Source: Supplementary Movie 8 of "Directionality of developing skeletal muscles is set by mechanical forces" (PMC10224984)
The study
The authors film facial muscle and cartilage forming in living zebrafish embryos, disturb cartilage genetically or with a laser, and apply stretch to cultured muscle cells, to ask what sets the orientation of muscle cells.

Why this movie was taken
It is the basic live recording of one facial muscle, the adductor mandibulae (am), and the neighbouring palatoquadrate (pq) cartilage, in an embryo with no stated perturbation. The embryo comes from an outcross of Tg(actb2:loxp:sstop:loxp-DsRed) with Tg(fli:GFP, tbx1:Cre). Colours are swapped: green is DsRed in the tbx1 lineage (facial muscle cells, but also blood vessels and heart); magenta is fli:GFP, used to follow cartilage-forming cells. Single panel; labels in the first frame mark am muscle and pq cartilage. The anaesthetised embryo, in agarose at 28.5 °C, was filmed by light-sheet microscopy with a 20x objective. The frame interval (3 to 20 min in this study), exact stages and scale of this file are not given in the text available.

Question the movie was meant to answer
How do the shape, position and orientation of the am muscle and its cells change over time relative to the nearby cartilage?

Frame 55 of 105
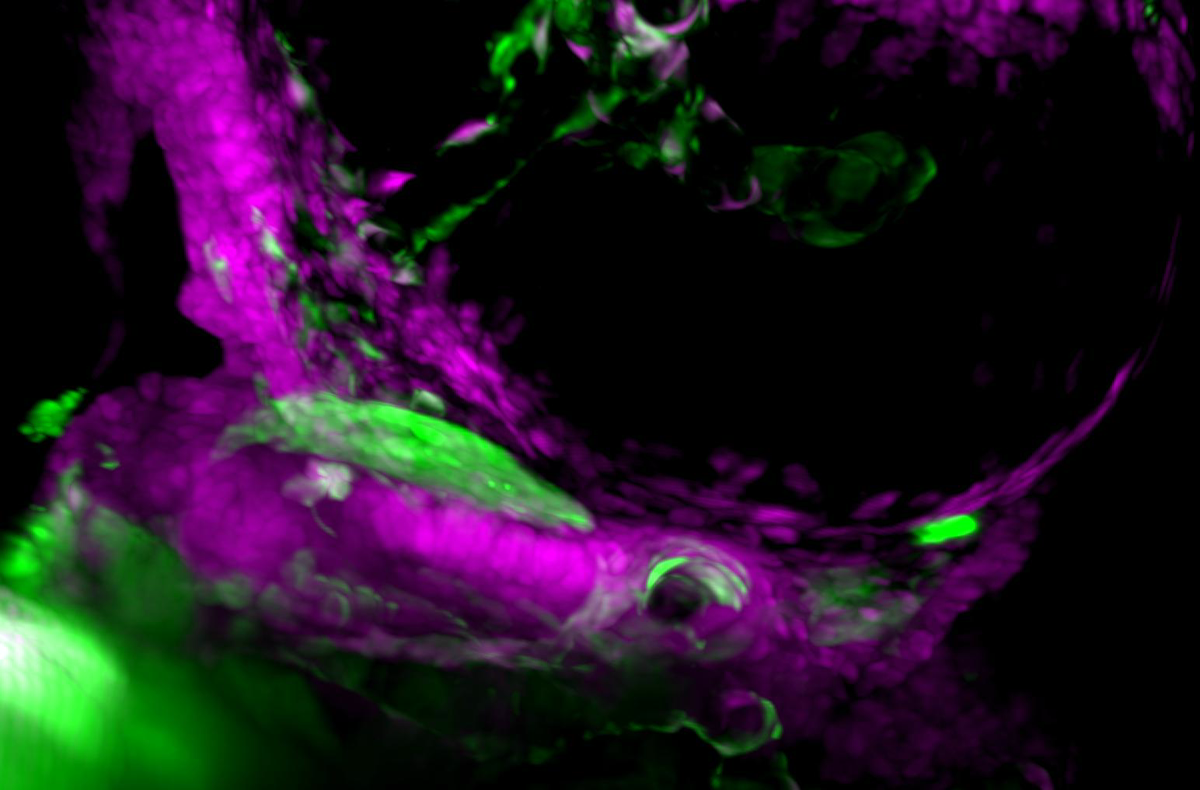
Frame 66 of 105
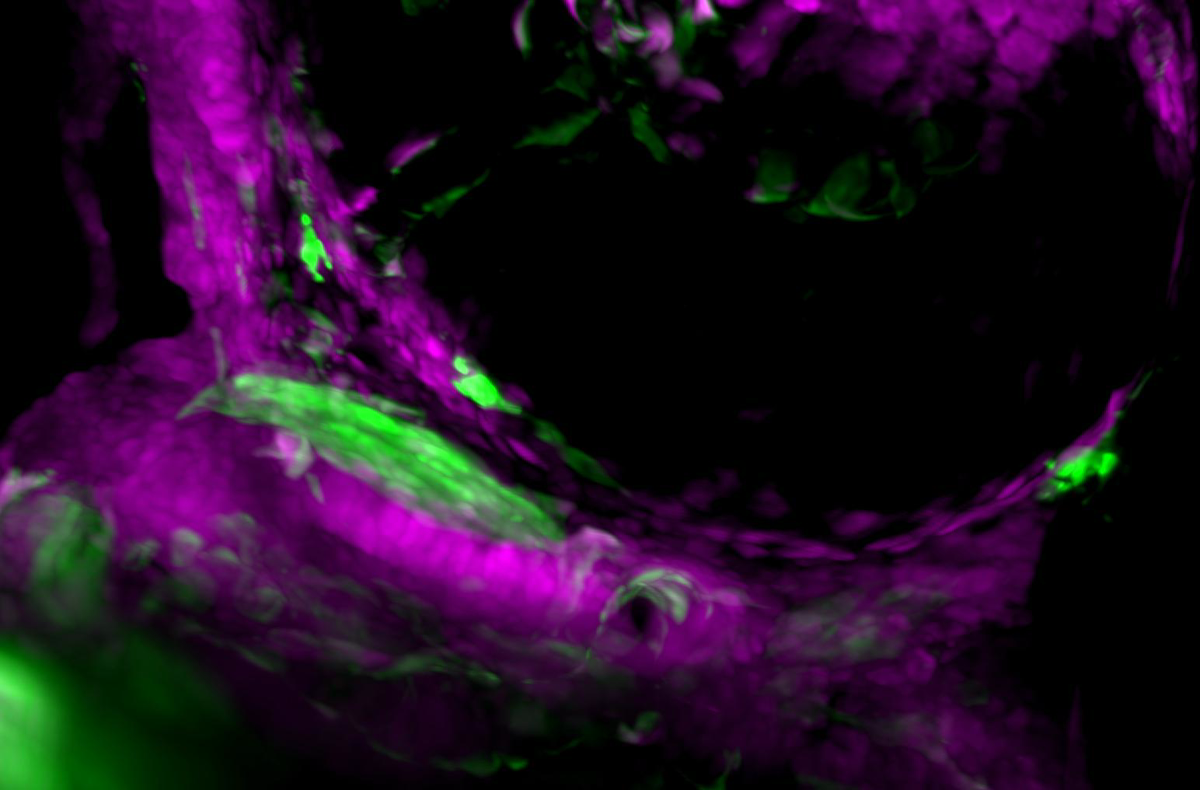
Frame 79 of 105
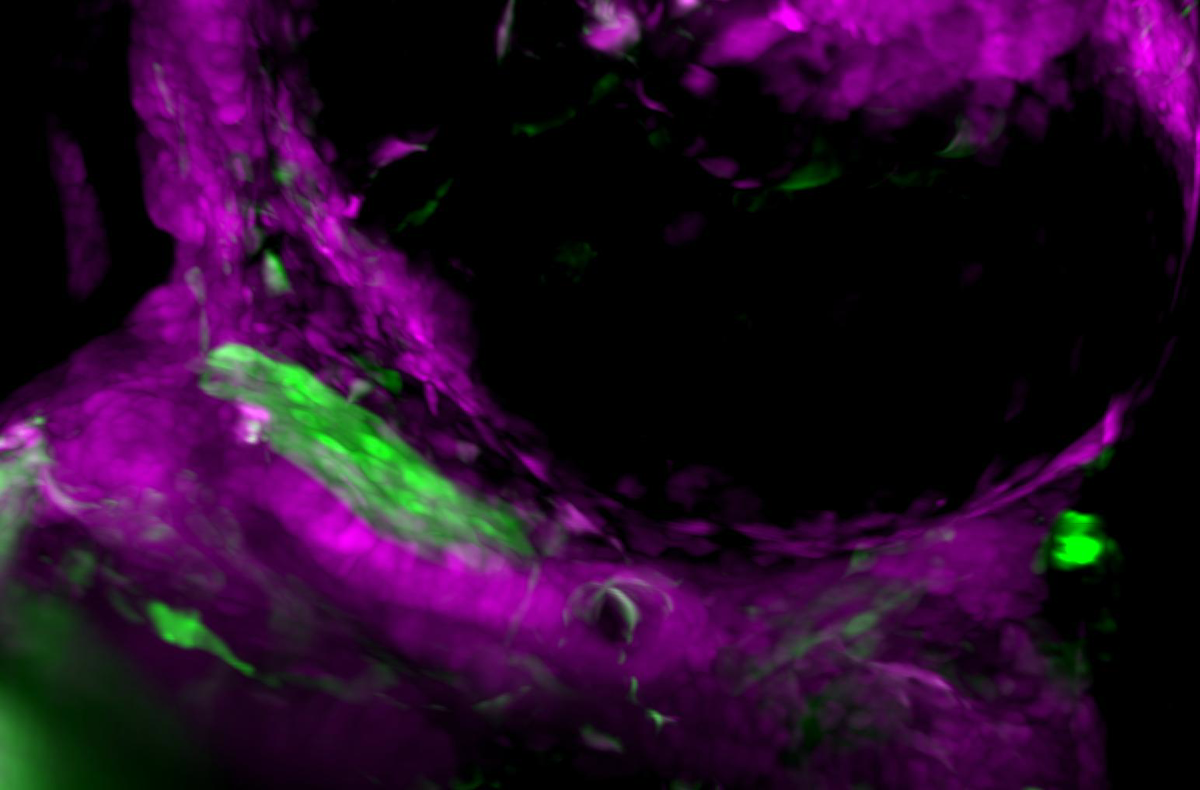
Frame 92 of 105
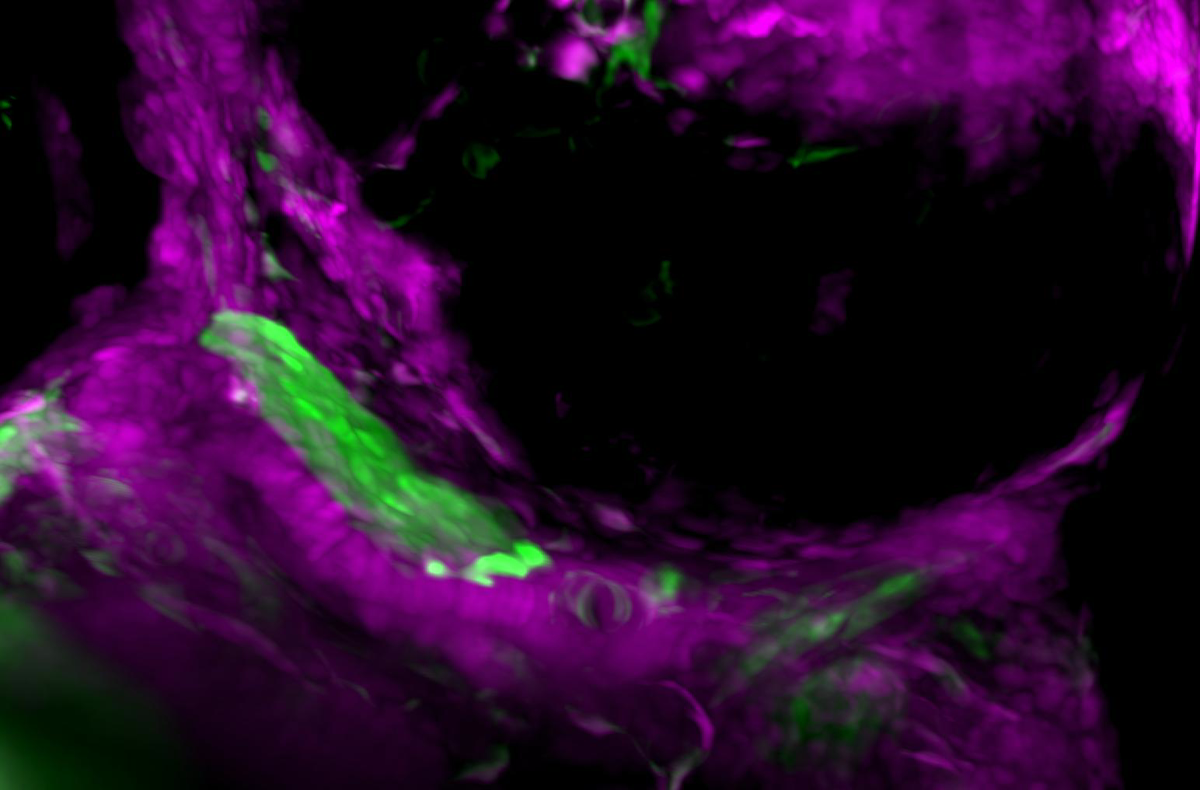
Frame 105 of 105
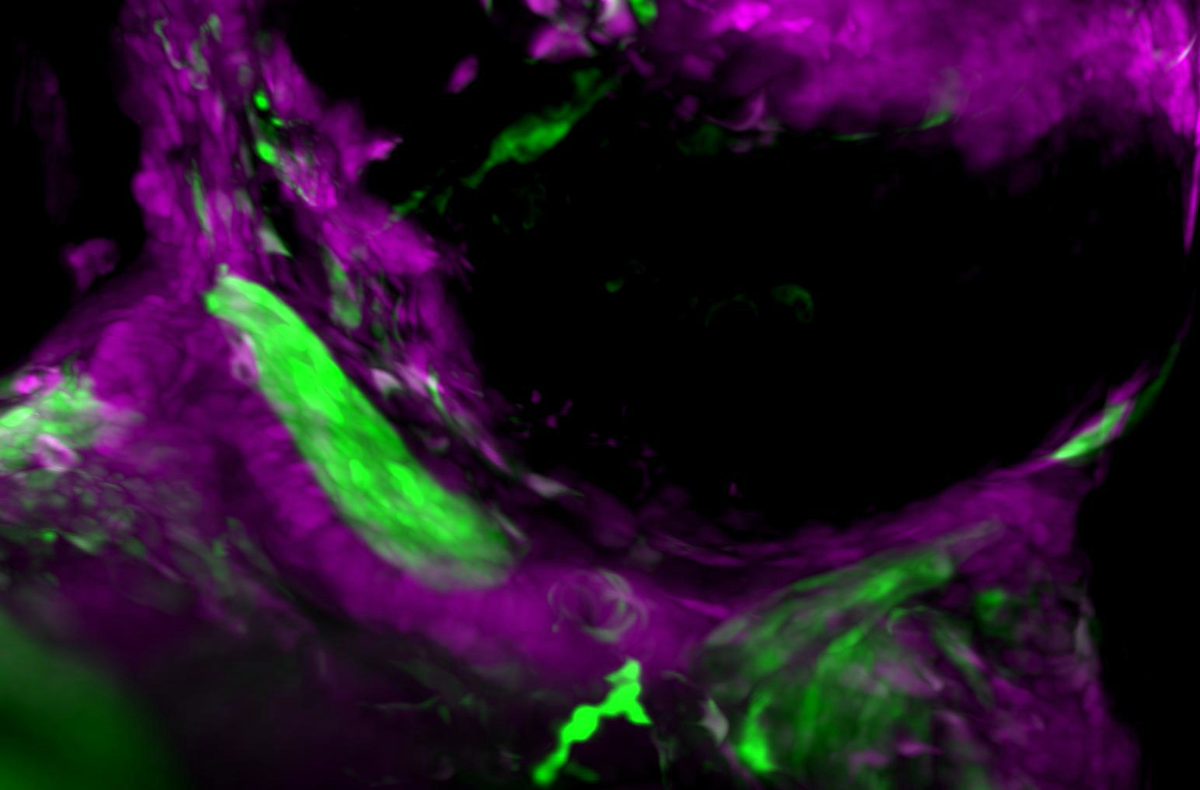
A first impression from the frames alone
The cartilage bends into an arc while the muscle stays straighter and spans it like a chord. Seen: the cross-striped rod is nearly straight around frames 50-55. From about frame 75 its rear stretch steepens more than the front stretch, and the bend deepens to the end. The muscle steepens with the rear stretch but slopes less. Rigid head rotation cannot give one rod two slopes, although tilt in depth could contribute. Inference: the muscle may restrain or pull the concave side, or stacks may add unevenly. Either way, the muscle could influence cartilage shape as well as the reverse.

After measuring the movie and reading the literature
Jaw cartilage rod appears to bow over time
In one live zebrafish embryo the jaw cartilage rod under the jaw-closing muscle changes, in the flat projected image, from nearly straight to a clear arc over about 17 hours; whether it bends in 3D and whether the muscle plays any part are untested, and a second embryo filmed in what may be another view shows a nearly straight rod.

First, what could not be tested: there are no depth data, no scale, and no embryo without working muscle filmed over these hours. The only other embryo old enough to compare, possibly in another view, has a nearly straight rod (-8 to +6 degrees; 0 of 1 repeats). All that follows concerns one embryo in projection.

The palatoquadrate (pq) is a rod of stacked cartilage cells; the adductor mandibulae (am), which closes the jaw, runs along its eye-facing side. The first reader saw the rod become an arc while the muscle stayed straighter.

The arc is there in the image. The slopes of its two parts differ by 7 degrees at frames 50-55 and 46 at frames 101-105, and bow depth rises from 3% to 20% of the chord. Changing end points and smoothing leaves 43-51 degrees at the last frame. The change is gentle until about frame 70-75, about 63 hpf by the legend's interval.

Existing cartilage takes part. Of seven cell-boundary stripes, five tracked cleanly both ways. From the vessel side toward the mouth they turn by 6, 24, 35 and 43 degrees, and the fifth by about 33 degrees from frame 70. The turn is spread along the rod rather than at one hinge.

Two parts of the description need correcting. The 'rear' is the mouth-side end (Movie 2 labels). And the muscle is not a chord: it runs within about 6 degrees of the steepening segment until late, is steeper than the rod's chord (47 against 35 degrees), and bows slightly the same way with no opening gap. Its anterior end lies on Meckel's cartilage (Fig. 5b).

Cause is untested. The muscle keeps a nearly constant length from frame 62 to 97 while the cartilage beneath lengthens, and the authors' laser cuts show that it is under tension, so a restraining strap is conceivable. But it does not shorten, and normal shaping coupled to movement of Meckel's cartilage needs no such pull. Projection is a serious rival: late in the movie the muscle looks wider and the gap narrower, as a turn of the head could also produce.

Fig. 4a prints stills in which the arch is visible, and the text ties the muscle's change of direction to Meckel's movement; my searches found no mention of pq curvature. Published work links muscle activity and growth direction to jaw-joint shape at later stages. What remains new is a measurement of one apparent arc. I rate it most likely ordinary morphogenesis, with low interest.

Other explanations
1. Projection: a rod already curved in depth rolls or yaws into view as the head turns. About 35%. For: no z data; near-straight rod in Movie 2; muscle looks wider (58 to 76 px) and the gap narrows (38 to about 25 px) by the end. Against: the vessel ring at the right end stays ring-shaped (by eye, not measured); the bend grows steadily from about frame 70 to 97 while gap and muscle width change little. Not excluded.
2. The muscle, slower-growing or stiffer, restrains the near face like a bimetal strip. About 8%. For: the concave side faces the muscle; muscle length is about 345-352 px from frame 62 to 97 while the cartilage beneath lengthens from about 245 to 312 px (span limited by hand-set rod ends); am is under tension at about 54 hpf by laser cut. Against: no muscle shortening (measured 375 px in the last frames), no bowstring gap, the muscle bows too, and its anterior end lies on Meckel's cartilage rather than pq (Fig. 5b). No muscle-loss test could be run.
3. Opening of the Meckel's-pq joint or a pterygoid-side outgrowth read as rod bending. About 7%. Against: the turn is spread over stripes present from early on. The element at the far left end could not be identified with certainty.

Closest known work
Nearest opened: PMC10224984 (source; text passages and Figs 1, 4, 5): same movie, Fig. 4a stills in which the arch is visible, and muscle reorientation with Meckel's translocation. Left as new: only the measurement of the apparent pq arc in this one embryo.
PMC4601018 (passages opened): loss of muscle activity changes the Meckel's-pq joint at 3-5 dpf; Meckel's surface is more plastic than pq. Same: muscle affects jaw cartilage shape. Differs: joint faces, later, no rod bending; a less plastic pq speaks mildly against muscle shaping it.
PMC5081689 (passages opened): paralysis, myod and vhl mutants alter Meckel's and joint shape at 5 dpf. Differs as above.
PMC9296026 (passages opened): growth direction shapes the jaw joint at 3.5-5.5 dpf. Same kind of growth-driven shaping; later, joint region.
PMC8917414 (passages opened): paralysis alters cartilage maturation and proliferation; chondrocytes do not proliferate until after 96 hpf. No pq bending.
PMC5457666 (abstract only): bone curvature and muscle action in limbs; different tissue and animal.

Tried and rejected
Splice or repeat artefact: only frames 1-18 are frozen; the bend develops gradually later.
Tracing artefact: survives anchor and smoothing changes.
Addition of new cartilage only: disfavoured, since 5 of 5 reliably tracked stripes turn by unequal amounts.
Single hinge: disfavoured.
Muscle shortening: none seen. A first run clipped the muscle at y=330, so its late lengths were discarded and remeasured.
Rear/front labels: corrected to anterior/posterior.
Correction to my first draft: 5 of 7 stripes, not 6, passed the forward-backward check, and only one of those five has a measured full-span turn over 40 deg.
Not possible here: 3D curvature, scale, muscle-ablated or paralysed embryos filmed to 72 h.

